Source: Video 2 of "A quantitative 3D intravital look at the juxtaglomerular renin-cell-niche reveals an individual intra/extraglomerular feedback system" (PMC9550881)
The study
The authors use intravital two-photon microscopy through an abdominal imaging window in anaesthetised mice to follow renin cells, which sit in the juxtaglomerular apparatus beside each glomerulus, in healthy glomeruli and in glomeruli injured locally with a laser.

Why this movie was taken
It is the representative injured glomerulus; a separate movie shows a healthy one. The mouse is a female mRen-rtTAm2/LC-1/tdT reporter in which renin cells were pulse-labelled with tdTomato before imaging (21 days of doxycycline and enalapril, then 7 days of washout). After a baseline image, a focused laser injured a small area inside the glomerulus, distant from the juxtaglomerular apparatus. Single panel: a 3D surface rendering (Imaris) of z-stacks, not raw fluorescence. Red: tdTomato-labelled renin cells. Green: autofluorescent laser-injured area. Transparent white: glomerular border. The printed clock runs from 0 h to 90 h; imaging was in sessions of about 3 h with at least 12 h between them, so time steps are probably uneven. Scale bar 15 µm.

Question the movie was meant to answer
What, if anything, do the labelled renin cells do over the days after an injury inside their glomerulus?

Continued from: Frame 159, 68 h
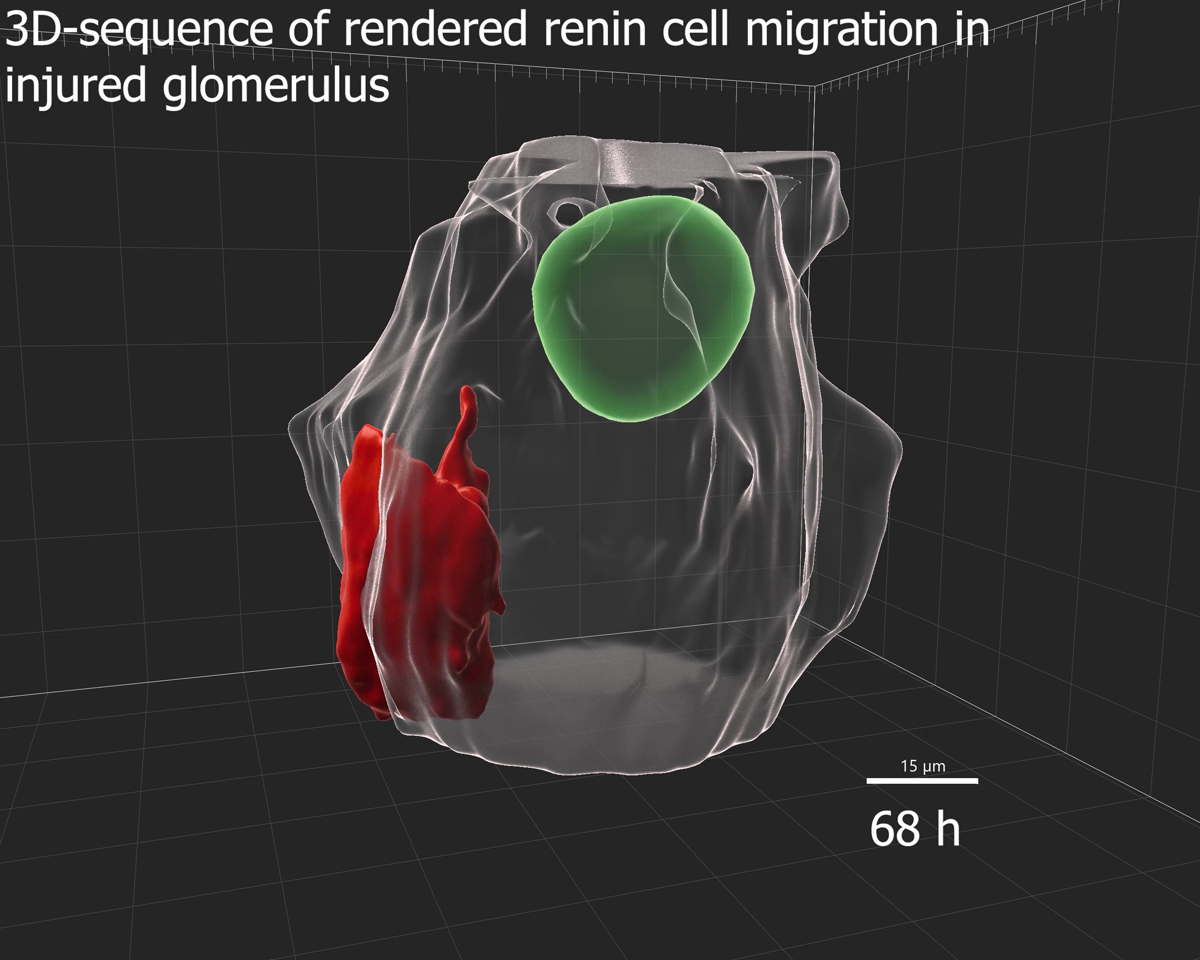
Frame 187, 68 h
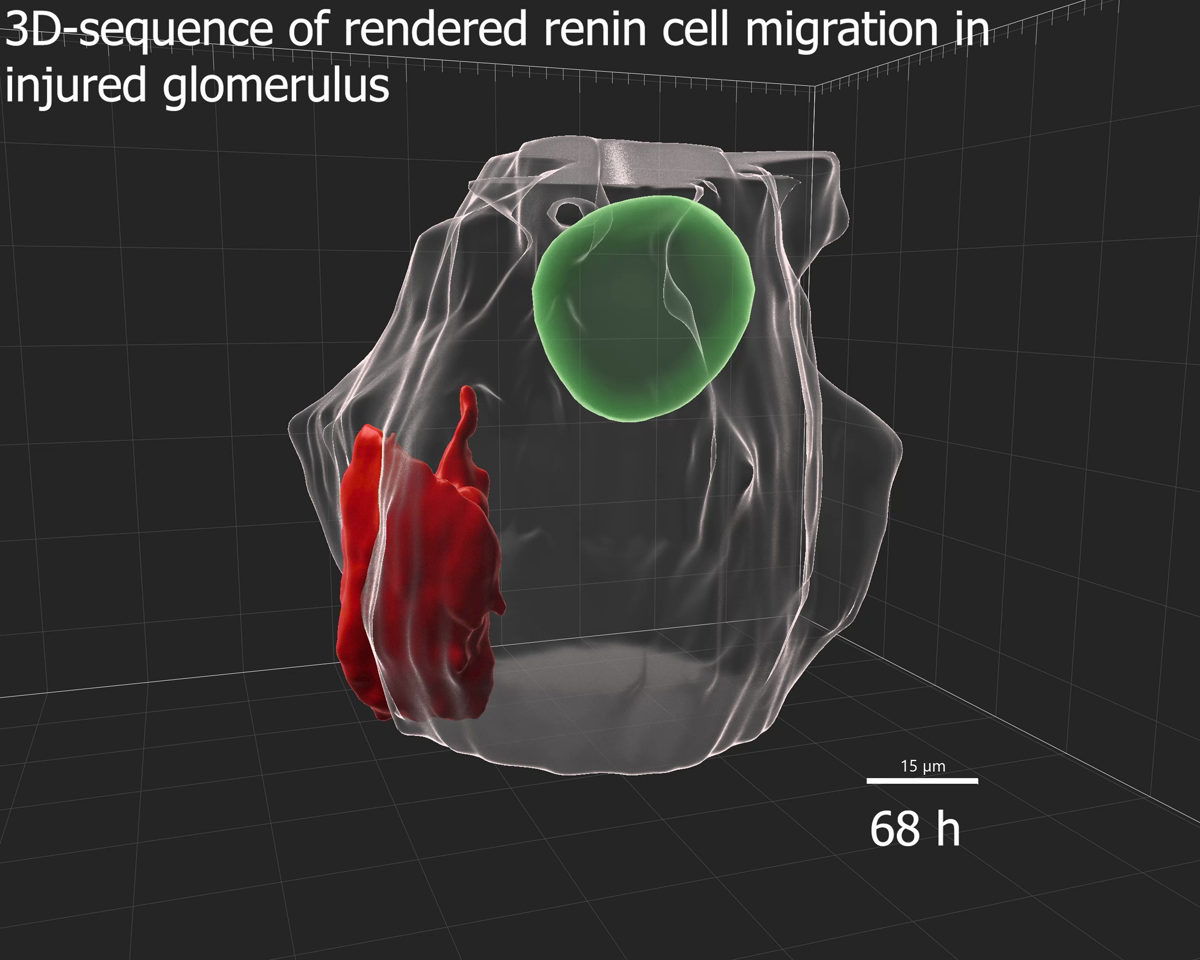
The renin cells show no further change: the clock still reads 68 h, and the tdTomato-labelled cluster keeps its slender inner process, shortened outer lobe and inner spur. This is one volume held on screen, so it cannot show whether the process is stable, advancing or about to withdraw.

The process itself is informative. It rises about 12 µm from the cluster but is only about 2 µm wide, even at its swollen tip. An undeformed nucleus, typically 5 µm or more across, would not fit there, so this is probably a cytoplasmic arm whose cell body remains in the cluster. Its continuity with the cluster also argues against a separate cell having arrived from elsewhere. At almost three days, the renin-lineage cells have therefore extended into the tuft without visibly relocating. Relocation would require the nucleus and rear of a cell to follow that arm.

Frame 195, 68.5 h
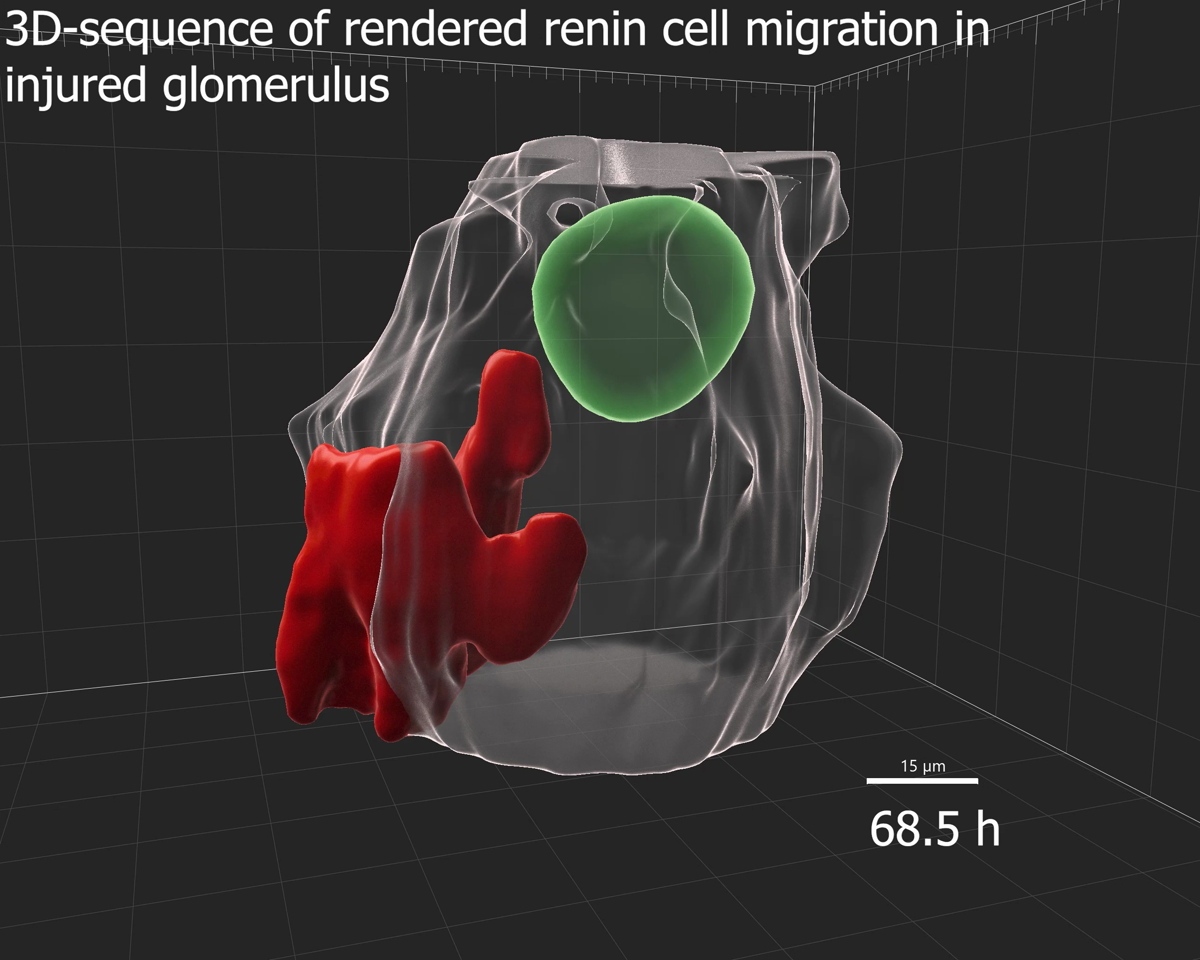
Renin-lineage label now occupies the tuft as thick, body-sized lobes. The inner arm, only about 2 µm wide before, is replaced by a column about 9 µm across. Its side lies within 1-2 µm of the lesion in projection, although depth could separate them. A second rounded lobe bulges about 11 µm further inward from the mid-flank. Both are wide enough to hold nuclei, so cell bodies may have followed the protrusions in. The column's base passes behind nearer lobes, so its continuity with the juxtaglomerular cluster is likely but not seen.

The labelled outline almost doubles in area in one step. Half an hour is too short for growth or division to do that, and fast for mesenchymal migration. The cluster also spreads about 8 µm outward, away from the lesion, so altered segmentation, alignment or labelled-cell detection probably contributes much of it. At the same printed time, a different outline flashed first, about a quarter larger, with a body of roughly 13 by 21 µm deeper in the glomerulus that is now absent. What counts as labelled tissue therefore depends on the rendering here. Label inside the tuft is supported; how and when it got there is not.

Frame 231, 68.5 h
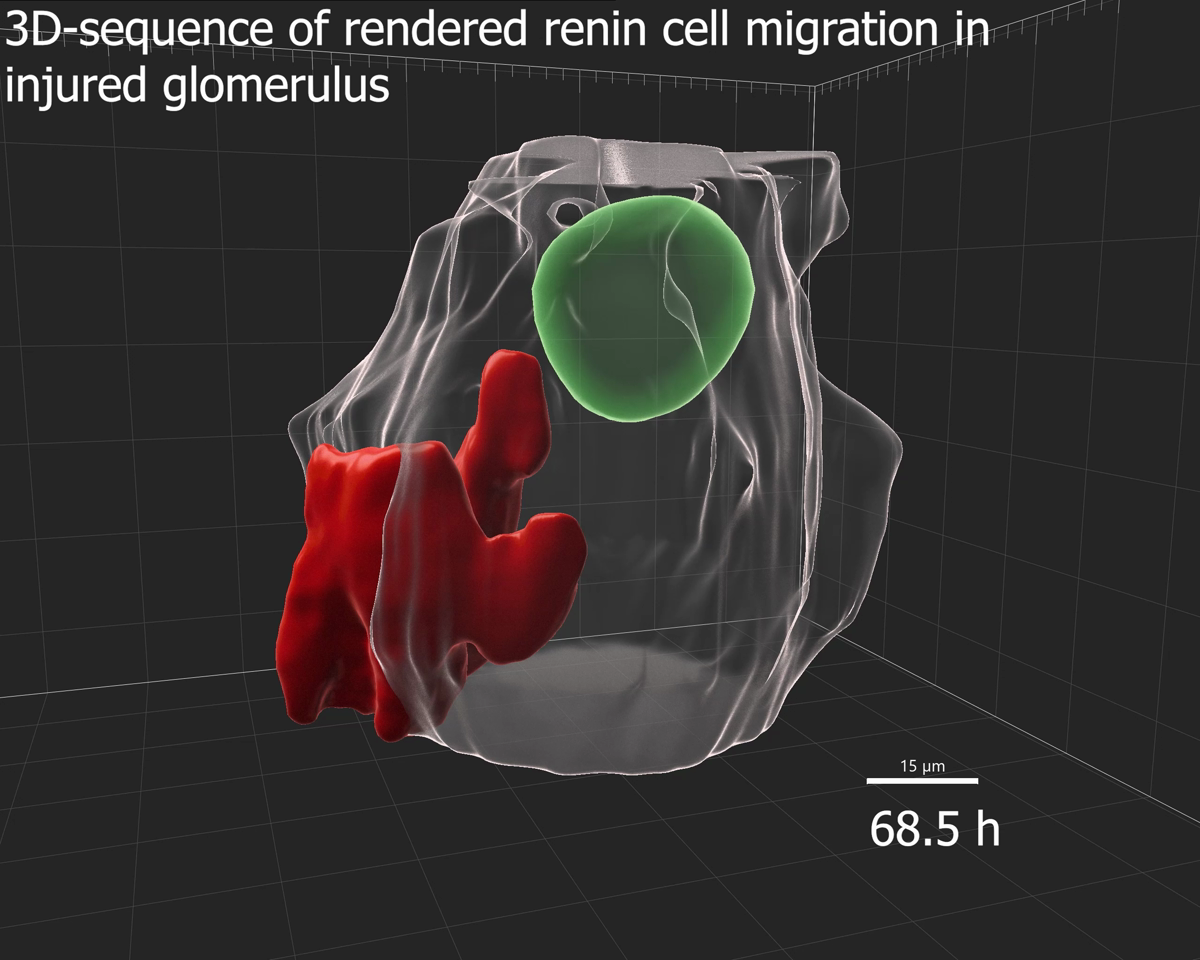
The renin-lineage cells show no further change: the clock still reads 68.5 h, and the tdTomato-labelled lobes keep the same shape and position. This is one volume held on screen, so it cannot show whether the cells have paused, anchored or are still advancing.

The held view does show how the cells are arranged. The column nearest the lesion has a broad head on a narrower stalk, which would suit a cell body that has moved forward while its rear remains attached. The mid-flank lobe also curves up toward the lesion, with its tip still about 14 µm short in projection, so more than one part of the population may be responding. Contact with the wound, and any mesangial replacement, remain unshown.

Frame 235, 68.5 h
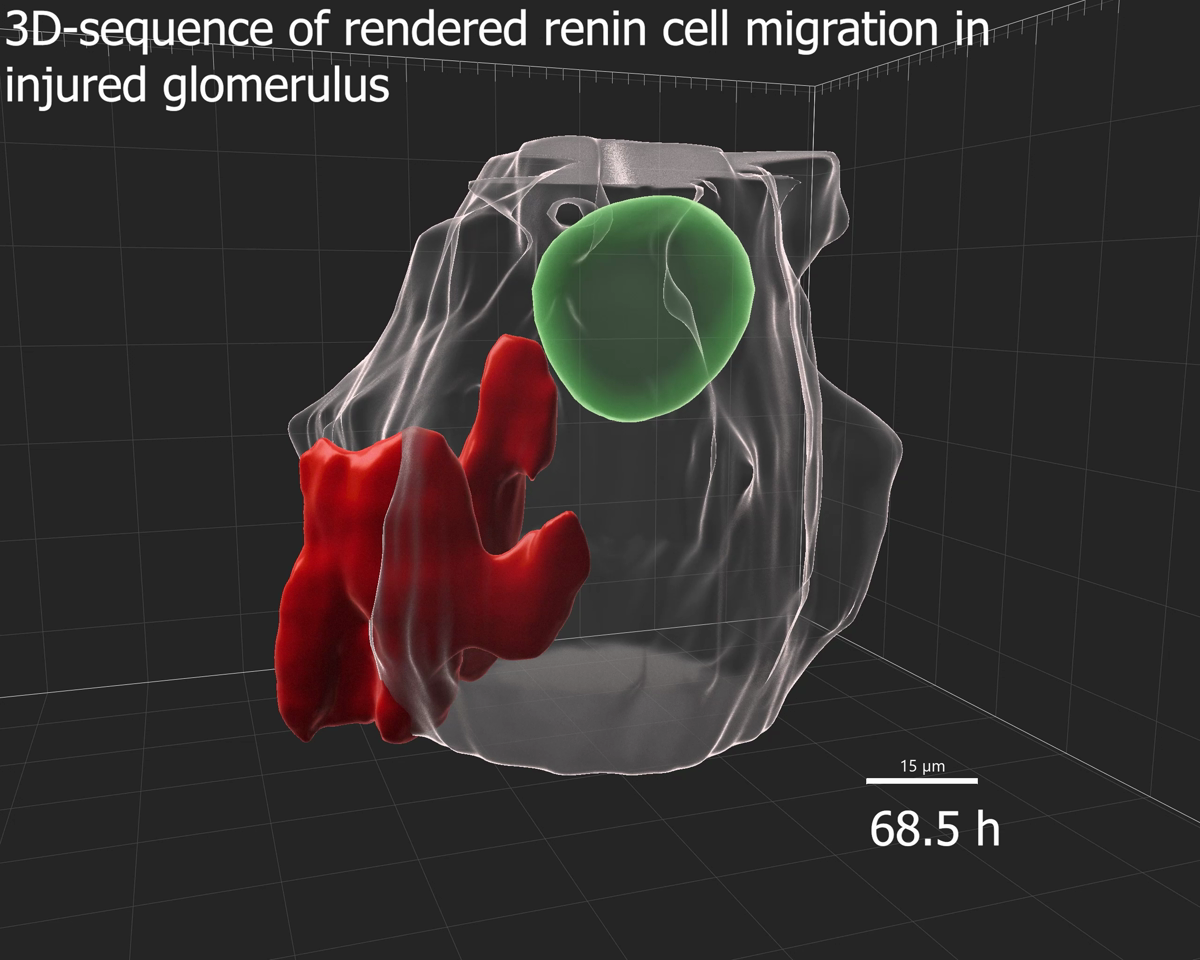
The renin-lineage cells have edged further into the tuft. The column nearest the lesion has risen about 2 µm and widened slightly toward the damage, closing the 1-2 µm gap so that its side now meets the lesion's edge in projection. The head remains broad above its narrower stalk, with a small pointed corner on its underside. The mid-flank lobe has traded its rounded end for a tapered tip without clearly advancing. This would fit protrusions being reshaped by actin while the cells hold their positions, perhaps with the column's leading cell sampling matrix at the wound margin.

The main cluster has also spread about 2 µm both upward and downward, so part of the gain may be a looser surface threshold rather than directed movement. Depth could still separate column and lesion, so contact is unproven. Because these shapes changed while the clock stayed at 68.5 h, it cannot give a speed here.

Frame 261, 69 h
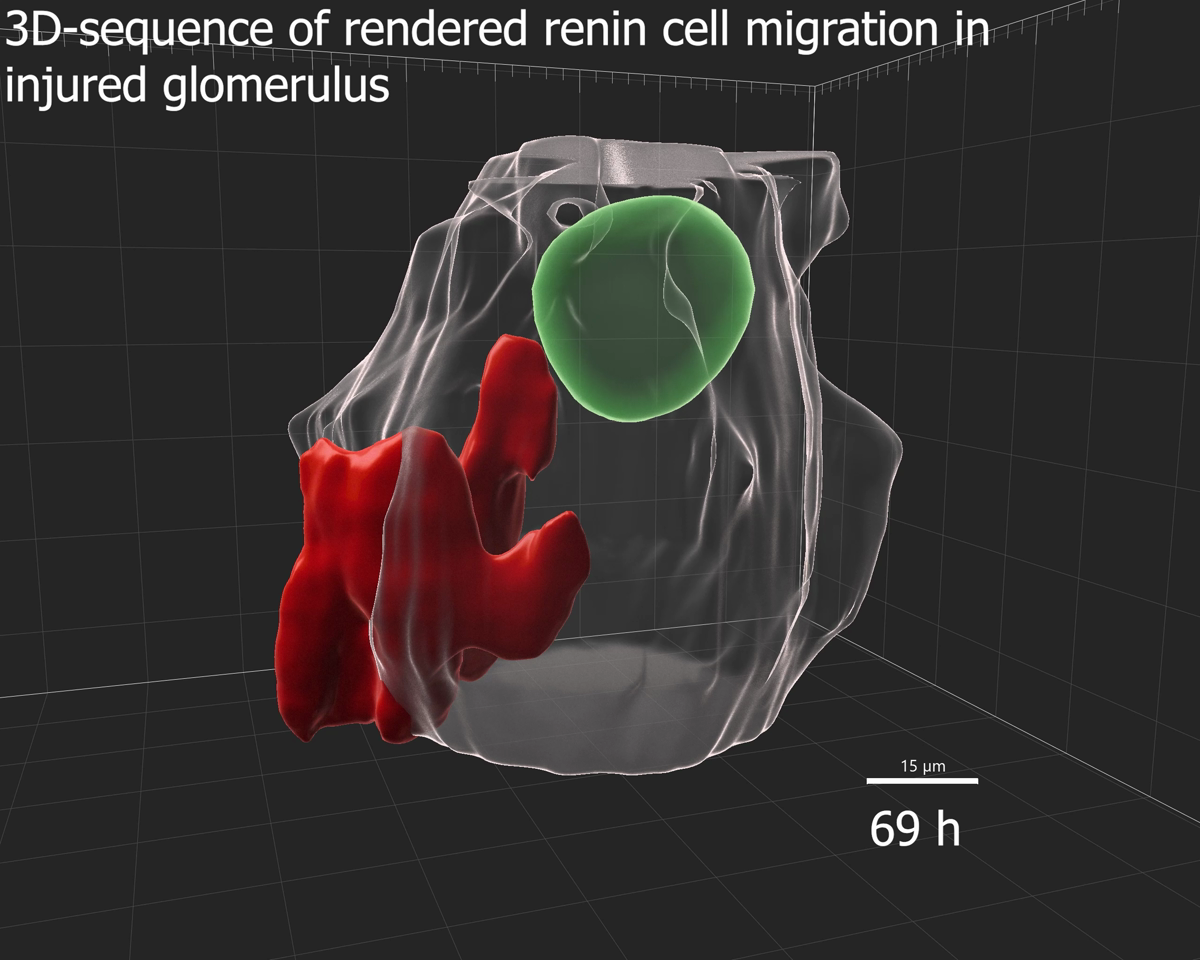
The renin-lineage cells show no change as the clock moves from 68.5 to 69 h: the column beside the lesion, the tapered mid-flank lobe and the main cluster keep exactly the same outlines. Living protrusions would hardly hold so precisely for half an hour, so this is probably one volume whose printed time updated late, and not evidence that the cells have paused.

That revises my last note: the reshaping I placed at 68.5 h probably belongs to the step from 68.5 to 69 h. The column's rise of about 2 µm would then correspond to roughly 4 µm per hour, plausible for actin-driven extension, although a looser surface threshold could account for much of it. At nearly three days, labelled cells remain inside the tuft with one column meeting the wound's edge in projection, but attachment to damaged tissue and replacement of mesangial cells are still not shown.

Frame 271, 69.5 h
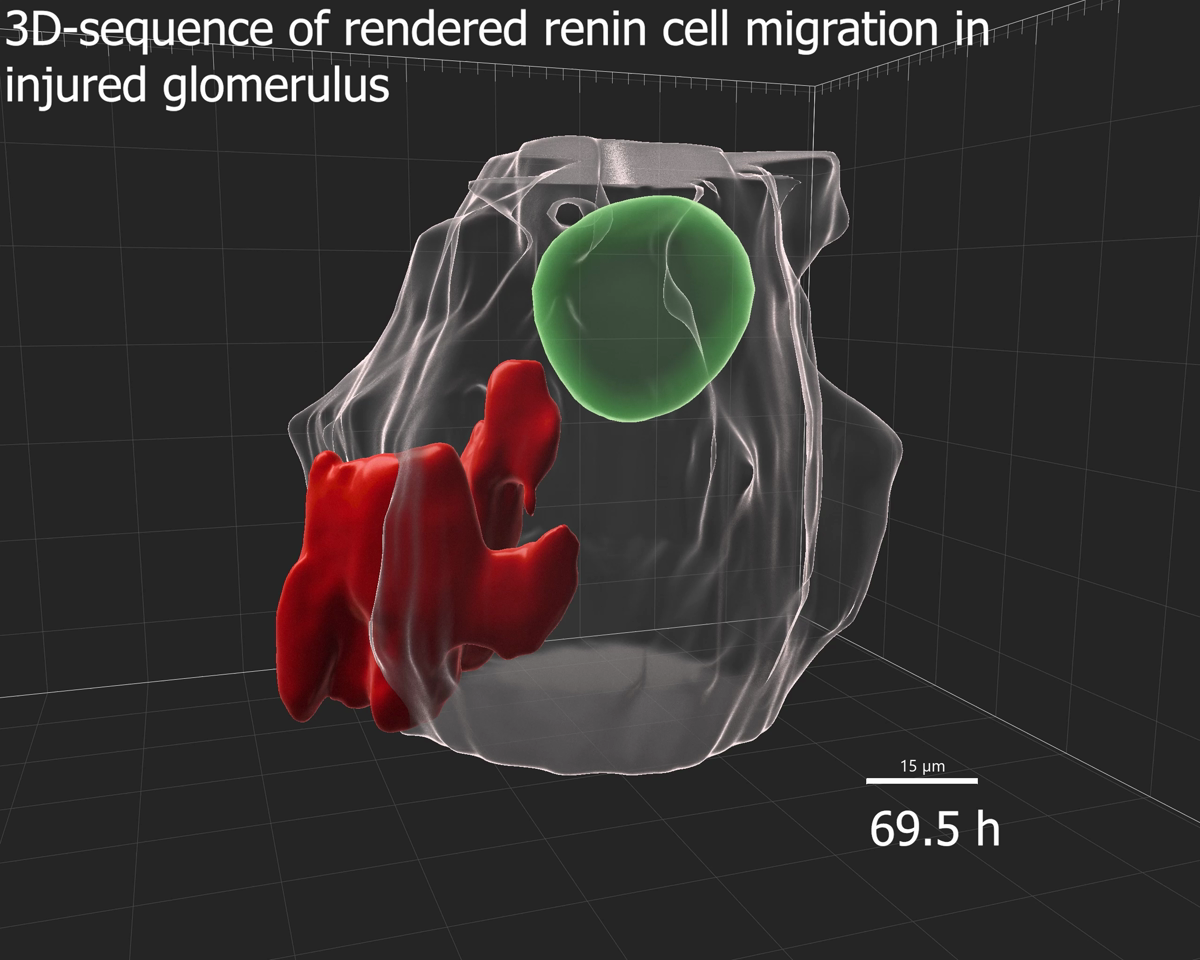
The renin-lineage cells have lost their small gain toward the injury, while a fine process now hangs from one of them in another direction. The column's top has dropped about 3 µm, reopening a gap of roughly 1-2 µm to the lesion in projection, and the mid-flank lobe has shortened by about 1-2 µm. The main cluster has also drawn in about 2 µm at both its upper and lower edges, so a stricter surface threshold probably explains much of this. That weakens my estimate of 4 µm per hour for the column's advance.

The pointed corner beneath the column's head is now a thin process about 5 µm longer, pointing away from the lesion. A stricter threshold alone would not lengthen it. However, a similar process hung beneath the column in the outline that flashed up at the start of 68.5 h, so it may have been there throughout and not always detected. It could be an exploratory protrusion or a trailing strand anchored to matrix. The body-sized lobes remain inside the tuft, without lasting contact with the wound.

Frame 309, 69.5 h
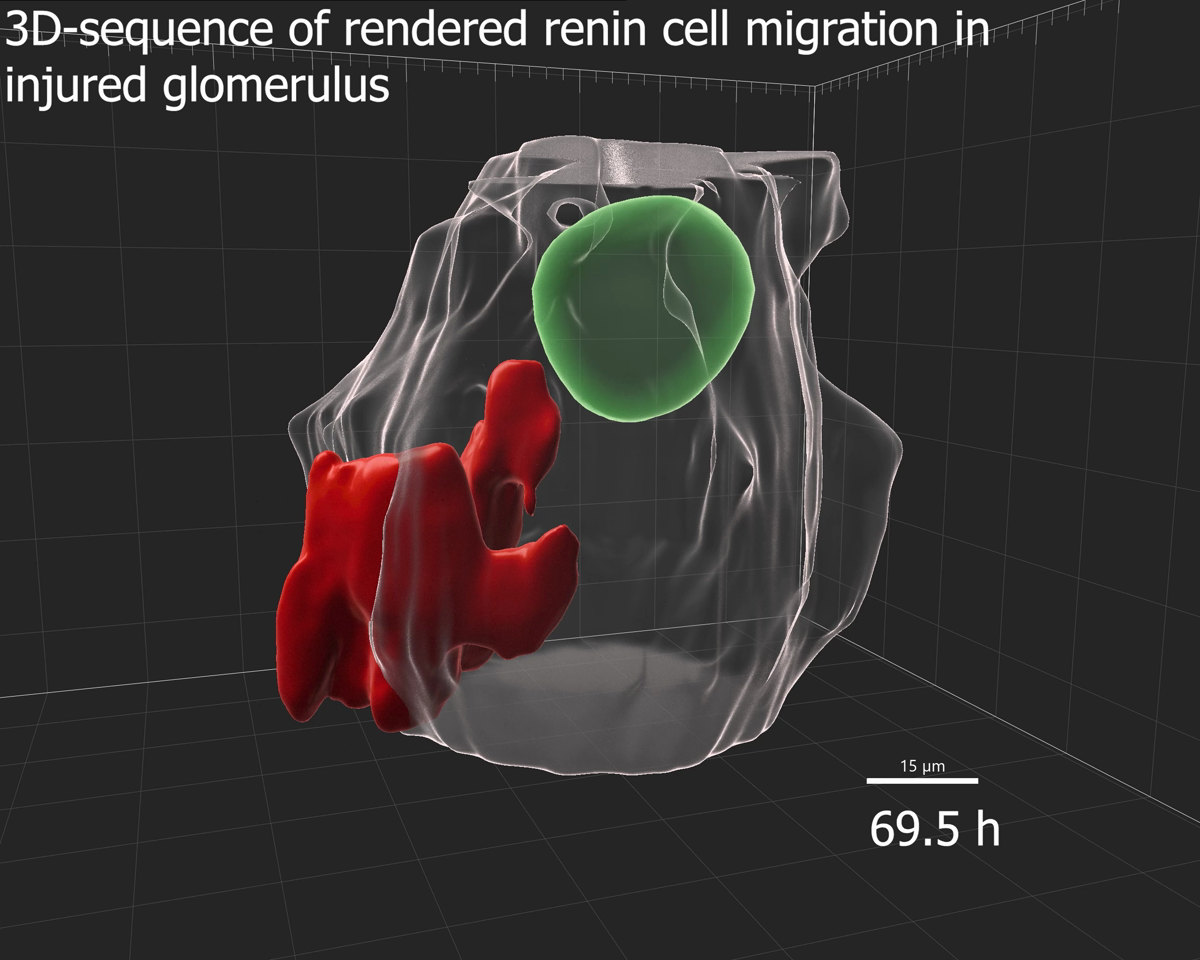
The renin-lineage cells show no change: the clock still reads 69.5 h, and the tdTomato-labelled column, its fine downward process, the mid-flank lobe and the main cluster all keep the same outlines. This is one volume held on screen, so it cannot show whether the fine process is anchored, extending or about to withdraw.

The held view does show that the population is divided in position. Most labelled volume still lies at the original flank, while two body-sized lobes reach into the tuft. The juxtaglomerular site has therefore not emptied, so renin release and arteriolar control could probably continue there while some cells respond to the injury. Whether the cells inside the tuft still make renin or are turning mesangial-like is unknown, because the pulse label marks origin and persists through such a change.

